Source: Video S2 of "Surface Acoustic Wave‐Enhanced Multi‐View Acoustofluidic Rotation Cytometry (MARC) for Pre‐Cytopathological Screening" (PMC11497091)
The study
The authors build a microfluidic device in which two facing interdigital transducers send surface acoustic waves into a PDMS channel, forming a standing wave with two pressure nodes. It is designed to hold suspended cells at the nodes and turn them by acoustic streaming, so that each cell can be imaged from several angles for cytology pre-screening.

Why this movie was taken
It is part of the basic description of the device, showing many cells in one field of view. The cells are Huh7, a human liver cancer line; the methods describe paraformaldehyde fixation before loading. Transmitted light, 20× objective, one panel: a strip of channel seen from above, with cells in two columns ("traces") along the channel. There is no fluorescent marker; the cells look unstained, but the paper does not state this for this movie. The validation camera is given as 30 frames per second; playback speed and drive voltage for this movie are not stated. No clock is printed. Scale bar 20 µm. The dark diagonal band is not explained.

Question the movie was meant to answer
How do the individual cells in the two columns move while the acoustic field is applied, and do they keep their positions?

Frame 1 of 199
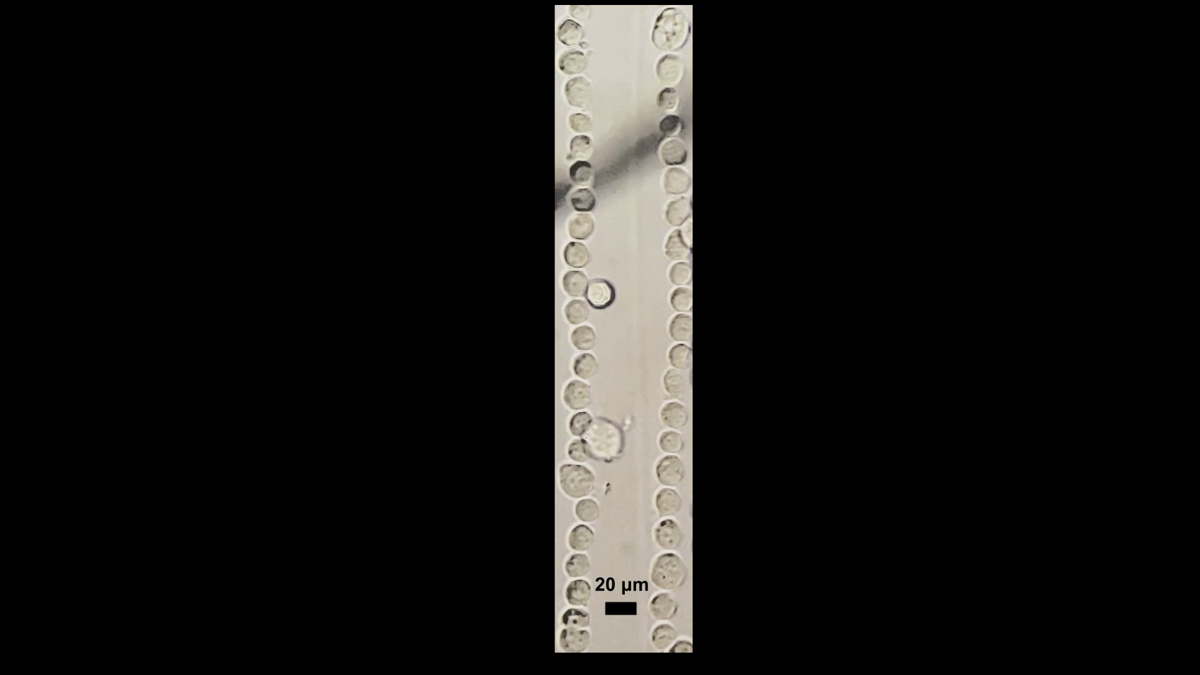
These are Huh7 liver cancer cells, detached, rounded and, according to the methods, fixed with paraformaldehyde. Crosslinking has stopped their cytoskeleton and metabolism, so any movement here should come from sound and fluid, not motility. In a standing acoustic wave, cells that are denser and less compressible than the medium are generally pushed to pressure nodes, while streaming in the surrounding fluid can exert a viscous torque that turns them. The movie tests whether each cell can spin while holding its place.

The cells have already been gathered: they sit in two single-file columns, many nearly touching, with the fluid between almost empty, as expected if the radiation force has already acted. Most are about 12–20 µm across, with a few larger. Two bright-rimmed cells lie just inside one column, probably at another height or not fully captured.

Without an evident stain, contrast comes from refraction and absorption, and off-centre granules and dark patches offer landmarks for rotation. The strong crescents in cells at the dark band need caution, because a round cell can act as a lens and bend the band's shadow; similar dark caps elsewhere may be cell contents. One frame cannot show whether any cell is turning.

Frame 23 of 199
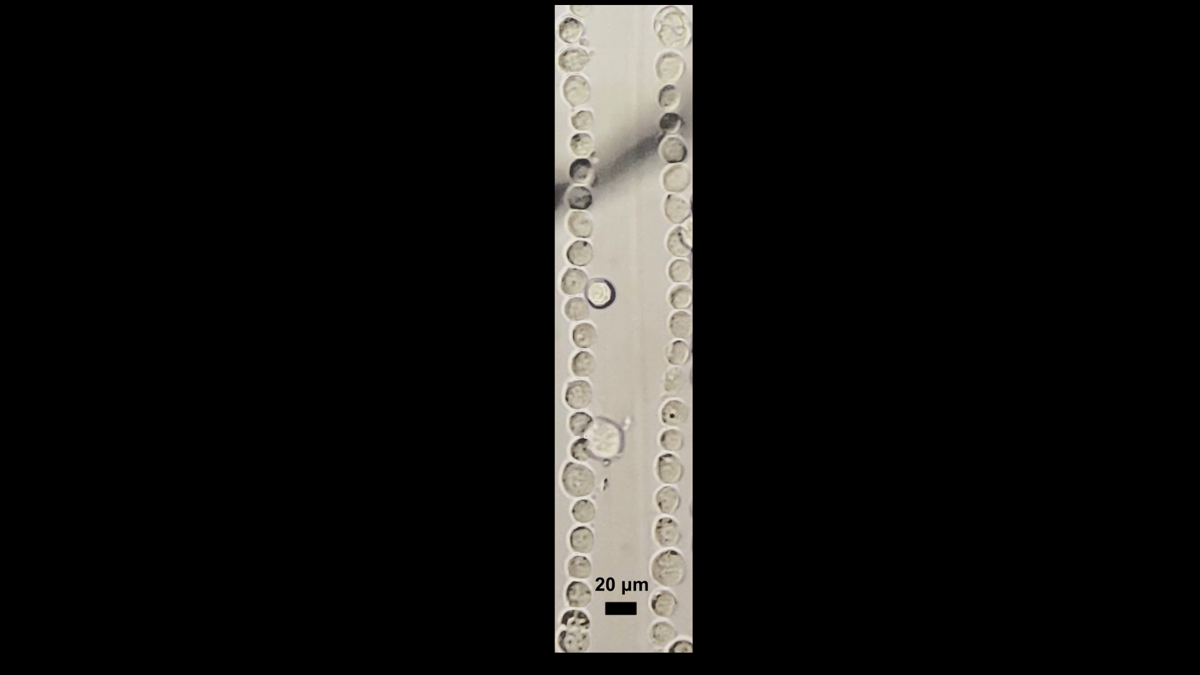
The cells in the columns are turning nearly in place. In one cell of the right-hand column a dark inclusion moves from the outer edge to the centre in about 11 frames, roughly a quarter turn, and in the left column a rim granule shifts from the outer to the inner side. A small particle beside a cell just above the dark band changes from its outer to its inner flank, probably carried over or under it. These landmarks suggest rolling about an axis along the channel, perhaps in opposite senses in the two columns, as paired streaming vortices would produce.

The right column and the upper left column also creep about 1–1.5 µm along the channel, while the lower left cells shift about as far the other way, so trapping across the channel is tighter than along it. The two bright-rimmed cells neither move nor turn, so they are probably stuck to a channel surface rather than awaiting capture. In one cell at the band, the dark crescent largely stays put, favouring a refracted shadow.

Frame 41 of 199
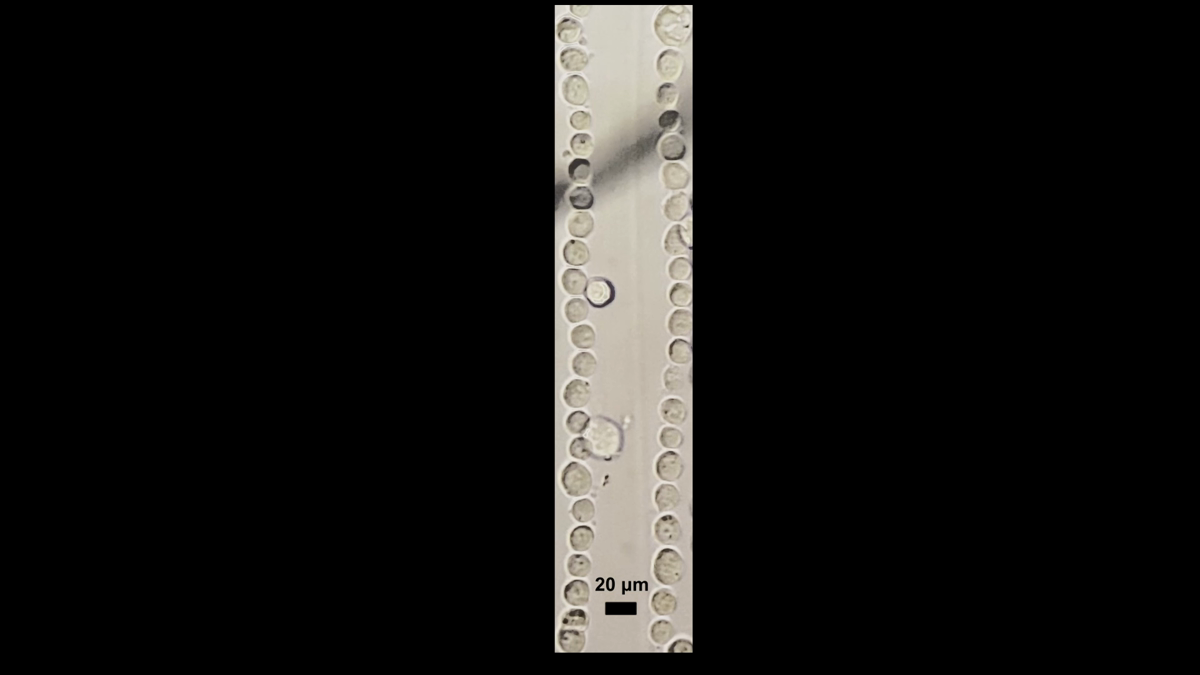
The spin is sustained rather than a brief rock. Beside the cell just above the dark band, the attached particle has gone from the inner flank back to the outer one, nearly completing a circuit since the start. In the right-hand column, the dark inclusion seen earlier at a cell's centre reaches the inner edge in about 6–9 frames and then fades, probably as it turns edge-on or out of focus. The inclusion's pace implies about 35 frames per turn and the particle's nearer 50, so cells probably need not share one rate; either is between one and two seconds if playback is near real time.

A granule near one end of a left-column cell swings from inner to outer side but stays at that end, as expected for an axis along the channel. Steady viscous torque from streaming probably drives this. Whether the columns turn oppositely remains open, since transmitted light does not separate upper from lower surfaces.

The right column creeps a little under 1 µm further in the same direction when judged against the stuck cells, which themselves shift by as much because the whole field moves. The cells remain in line. The persistent band crescents further support refracted shadow.

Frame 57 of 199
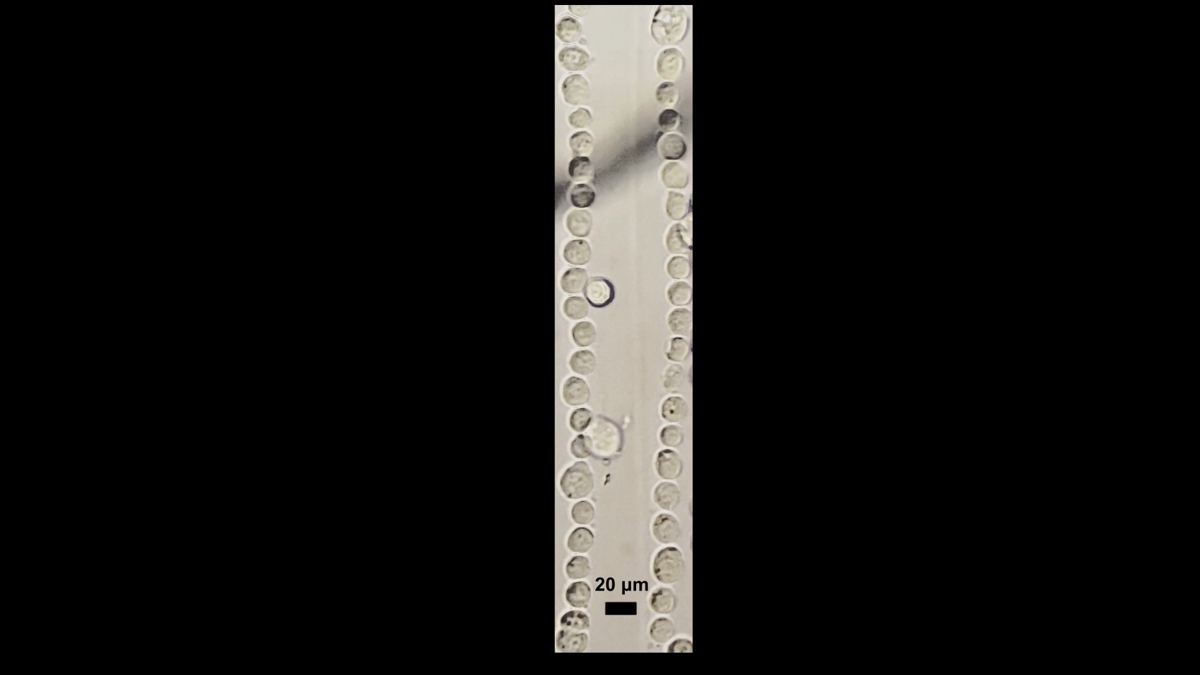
The cells keep turning at their nodes, and their landmarks move like parts of solid bodies. In the left-column cell just above the dark band, the granule at the cell's centre reaches the inner edge and disappears, while the attached particle leaves the outer flank and is hidden against the cell: about a quarter turn each. In the right column, an inclusion moves from outer edge to centre in about 8–10 frames, so the streaming torque still appears steady.

Rotation also reveals cell structure. Two right-column cells briefly turn a clear notch into view, probably a vacuole or dented surface. Low in the left column, one cell's dark patch stays on the outer flank, so its turning may be slower or tilted.

The band crescents now break up and change shape, so the refracted shadow is probably modified by rotating contents. The right column creeps slightly under 1 µm more in its earlier direction, while upper and lower left cells separate by roughly 1 µm each way, which argues against simple bulk flow.

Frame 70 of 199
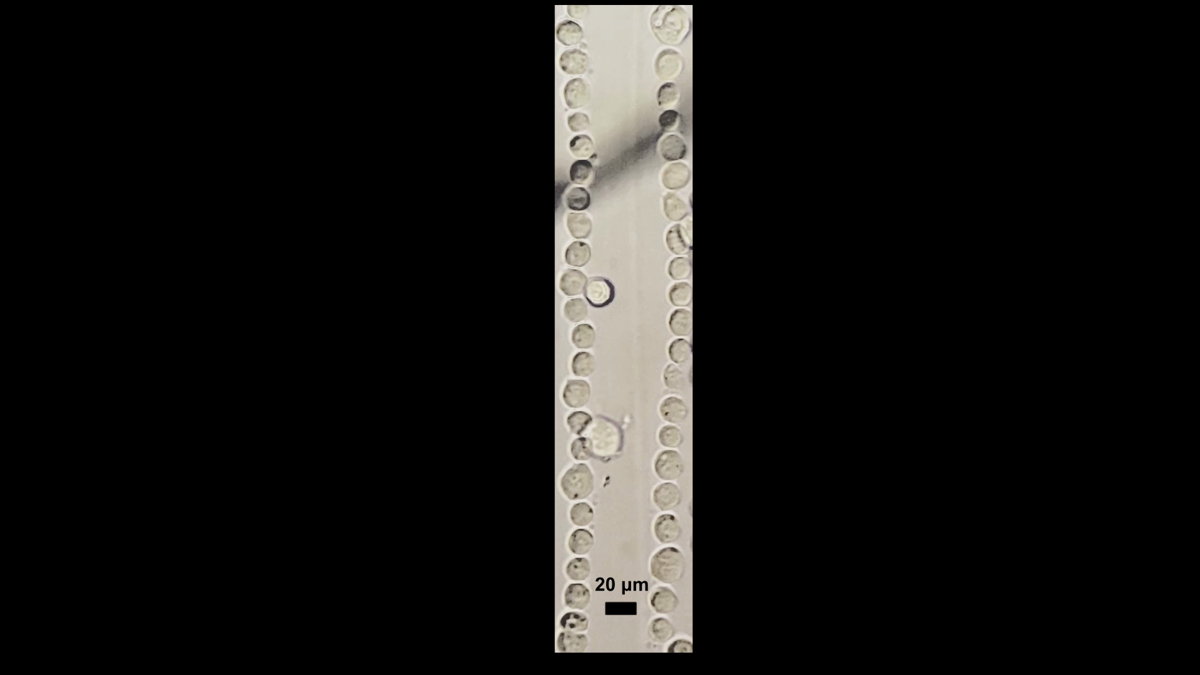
The cells keep rolling about axes along the channel, and one now shows opposite faces moving in opposite directions. In the left-column cell just above the dark band, small granules pass from the inner side, across the centre, to the outer side in about 9 frames. Meanwhile the attached particle, hidden since leaving the outer flank, emerges on the inner flank and lingers there, as expected when its path turns toward or away from the viewer. It was last on this flank about 45–50 frames ago, so the turn rate has held roughly steady, which suggests a constant streaming torque.

In the right column, the notched cell turns its notch out of view and again looks round. The particle's dark cap faces away from the band, supporting the lens explanation.

Upper left-column cells creep about 1.5–2 µm along the channel, and the lower cells follow by about 1 µm. The right column stays nearly still, so axial holding is weak and local, perhaps reflecting uneven streaming or cell contacts.

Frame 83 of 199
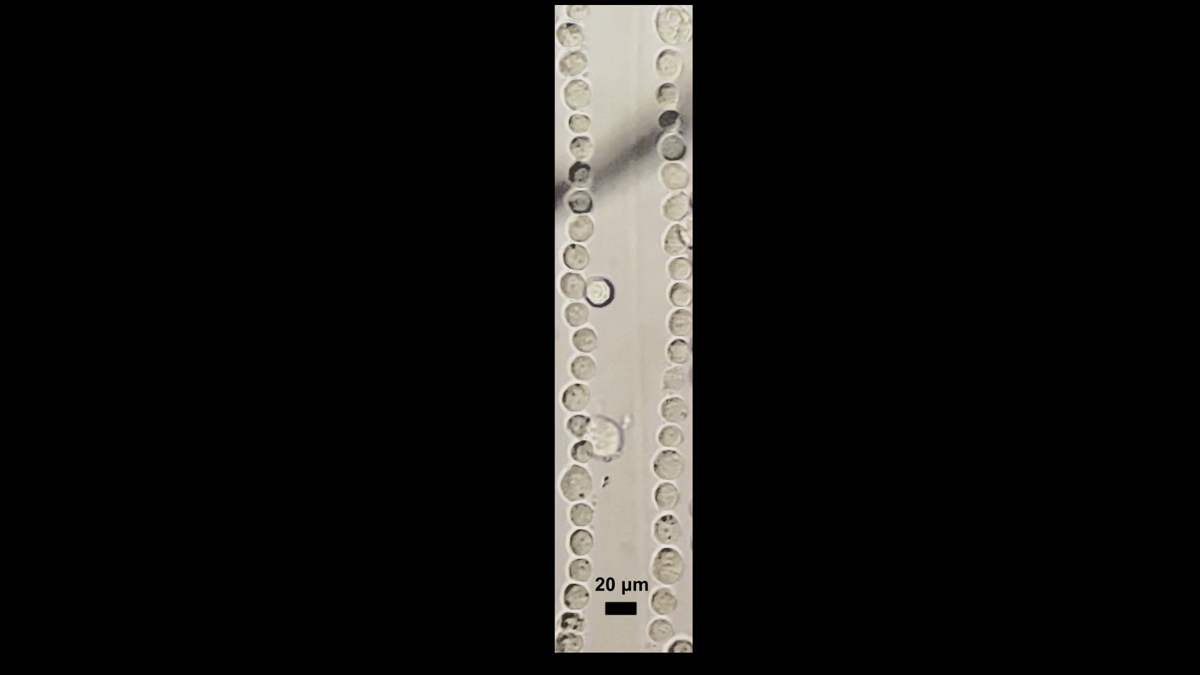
The cells go on rolling, and those that are not perfect spheres now make this plain. The pale left-column cell just below the band shows a flattened, cornered outline that becomes round within about 7 frames. In a fixed cell this is most likely an irregular body showing another face, not active reshaping. In the next cell along, the dark granule crosses slowly from the inner to the outer side of the midline while staying at the same end, as expected for a landmark close to the rotation axis.

The attached particle leaves the inner flank and is hidden. The dark cap on its host cell thins and breaks up while the cell barely shifts relative to the band, so I no longer think a refracted shadow explains that cap by itself; rotating contents probably contribute. The crescents at the band also change outline.

Mid-left cells creep 2–3 µm toward nearly stationary lower neighbours, closing gaps slightly, whereas the right column holds still. Spinning and lateral trapping persist, but spacing along the node is not fixed.

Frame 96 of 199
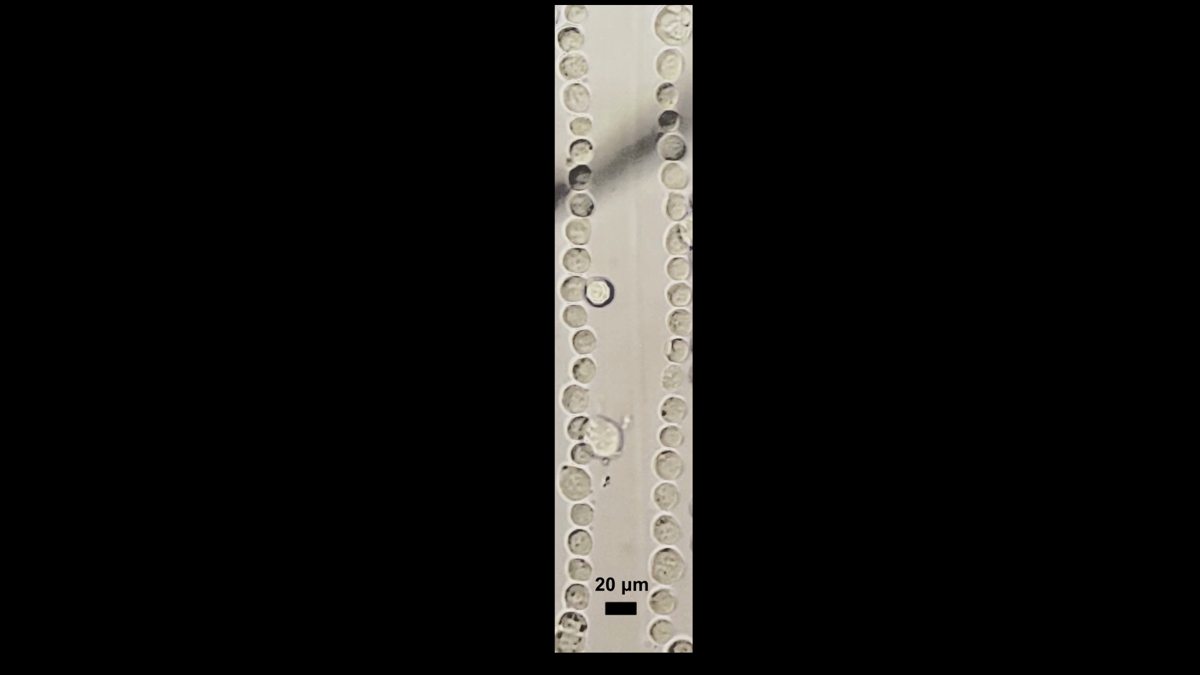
The cells are still being rolled steadily by what is probably a constant streaming torque, and the landmark with the longest record completes another circuit. Beside the left-column cell just above the dark band, the attached particle re-emerges on the outer flank, about 45–50 frames after it was last there. The host's dark granule crosses from just outside the midline to the inner rim, opposite to the granules around frame 70, as expected if the other face is now in view.

Not all cells share this rate. In the cell at the band's lower edge, an inclusion travels from the outer rim to the centre in about 6–9 frames, a quarter turn at a similar or slightly faster pace. By contrast, the large irregular cell low in the left column is only now nearing the view it showed at the start, so it has needed almost 100 frames for one turn. The pale cell below the band regains its flattened, cornered side, supporting a fixed irregular body presenting different faces.

Upper and middle left-column cells creep another 2 µm or so toward almost stationary lower neighbours, while the right column holds its spacing.

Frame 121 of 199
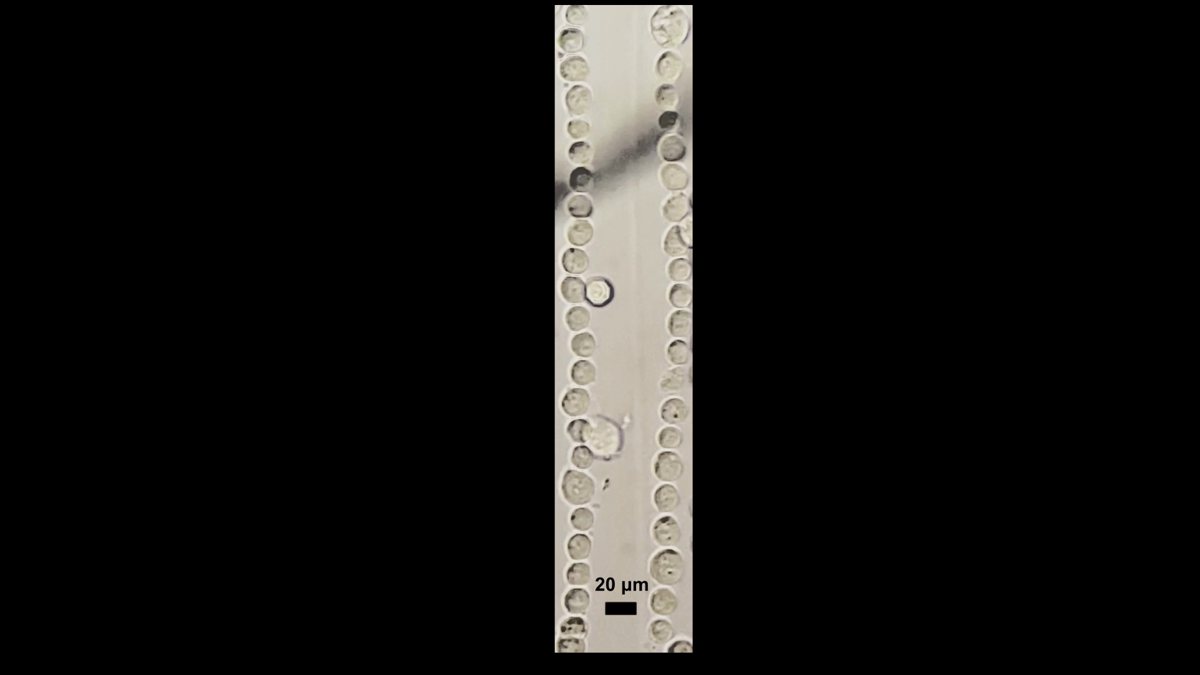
The rolling continues at a similar rate, and the attached particle gives another timing. It leaves the outer flank of its host above the dark band, is hidden, and reappears on the inner flank by about frame 109, lingering before it is lost again. It was last there about 40 frames earlier, so a period of 40–50 frames still fits a near-constant streaming torque. The host's dark cap changes from an arc to a patch on the outer side, further evidence for rotating contents.

Low in the left column, one cell's granule takes about 17–20 frames to pass from just inside the midline to near the outer edge, and that cell repeats its view only about every 60 frames, so cells turn at different rates. The large cell at the end of the right column narrows and widens as it shows several clear compartments, perhaps vacuoles in an ovoid fixed body.

The lower left cells, almost still before, now creep 2–3 µm along the channel, while the other left cells and the right column follow by about 1 µm. As the left column advances, one of its cells slides partly across the large stuck cell with both outlines still visible, so the two lie at different heights.

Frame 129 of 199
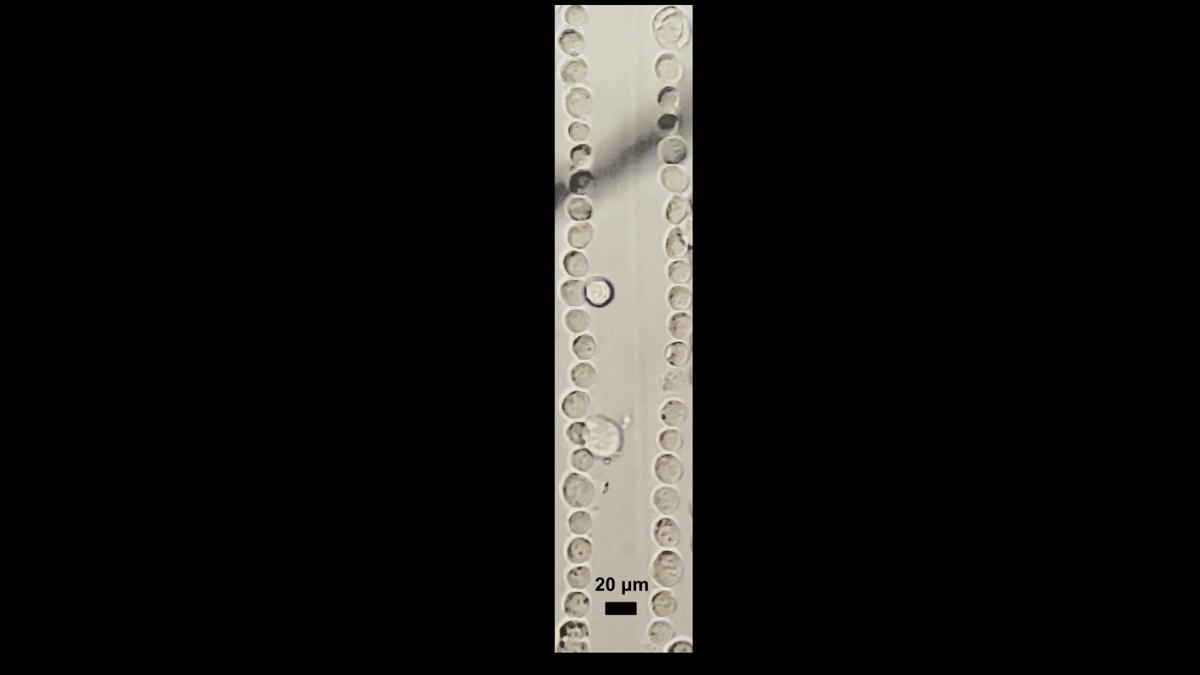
The cells complete another stretch of rolling, and two landmarks on the same body agree. In the left-column cell just above the dark band, a granule crosses from outside the midline to the inner side in about 5 frames. The attached particle re-emerges on the outer flank by frame 129, roughly 35–40 frames after its last spell there. Both fit the earlier period and a near-constant streaming torque. In the cell at the band's lower edge, an inclusion again moves from the outer rim toward the centre, then fades. If it is the one seen before frame 96, that cell turns about once in 40 frames, close to the host's rate. A right-column granule moves from centre to inner edge, and two cells there show clear notches again.

Both columns now creep the same way, about 1–2 µm, including the cell beside the smaller stuck cell. Free debris drifts with them while the stuck cells stay fixed. Slow bulk flow now seems likely to contribute, so I soften my earlier argument against it: the nodes hold cells across the channel but only weakly along it.

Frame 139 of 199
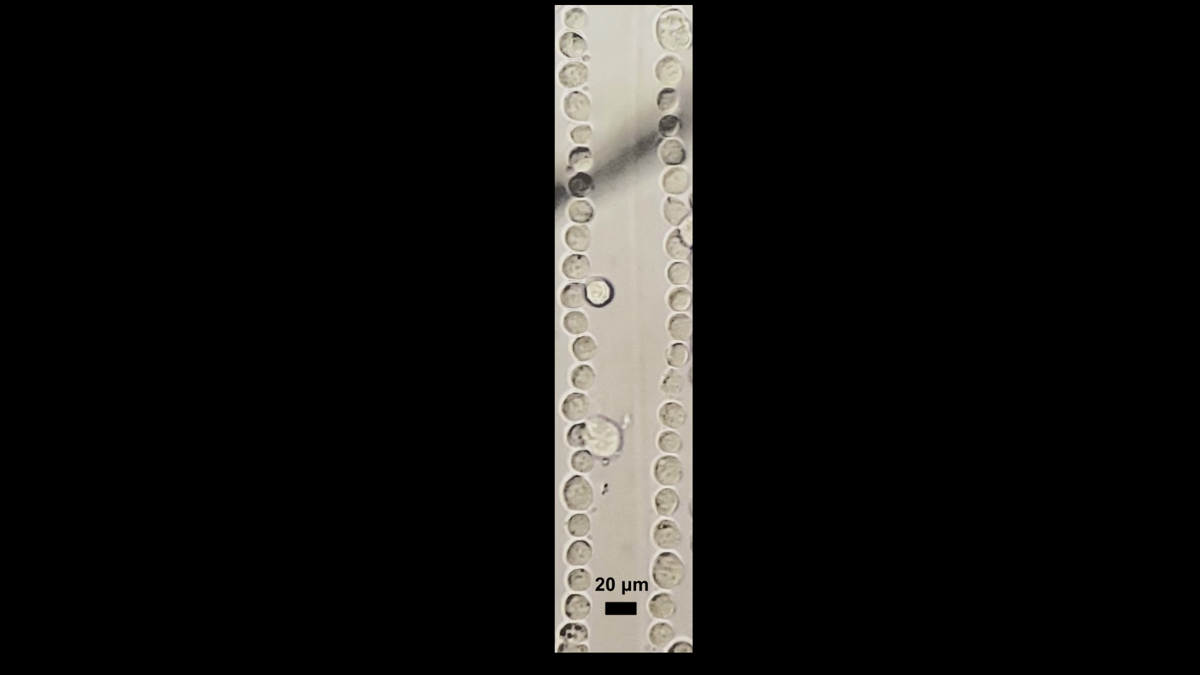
The cells have turned roughly another quarter, and the landmarks now show the turn-round expected at the edge of a rolling body. In the left-column cell above the dark band, a granule travels to the inner rim, hangs there around frames 134–136, then heads back toward the centre, presumably on the opposite face. Its attached particle meanwhile lingers on the outer flank and only begins to fade by frame 139. Two marks on nearly opposite sides turning round together fit one rigid, fixed cell driven by steady streaming torque. In the cell at the band's lower edge, an inclusion likewise stalls at the inner rim, edges inward and fades.

The large cell at the end of the right column swaps a curved internal boundary for several compartments, so rolling exposes different internal views.

Both columns creep another 1–2 µm the same way, while the stuck cells stay put. The free debris again shifts by a similar distance in the same direction, so slow flow along the channel probably carries cells and debris together.

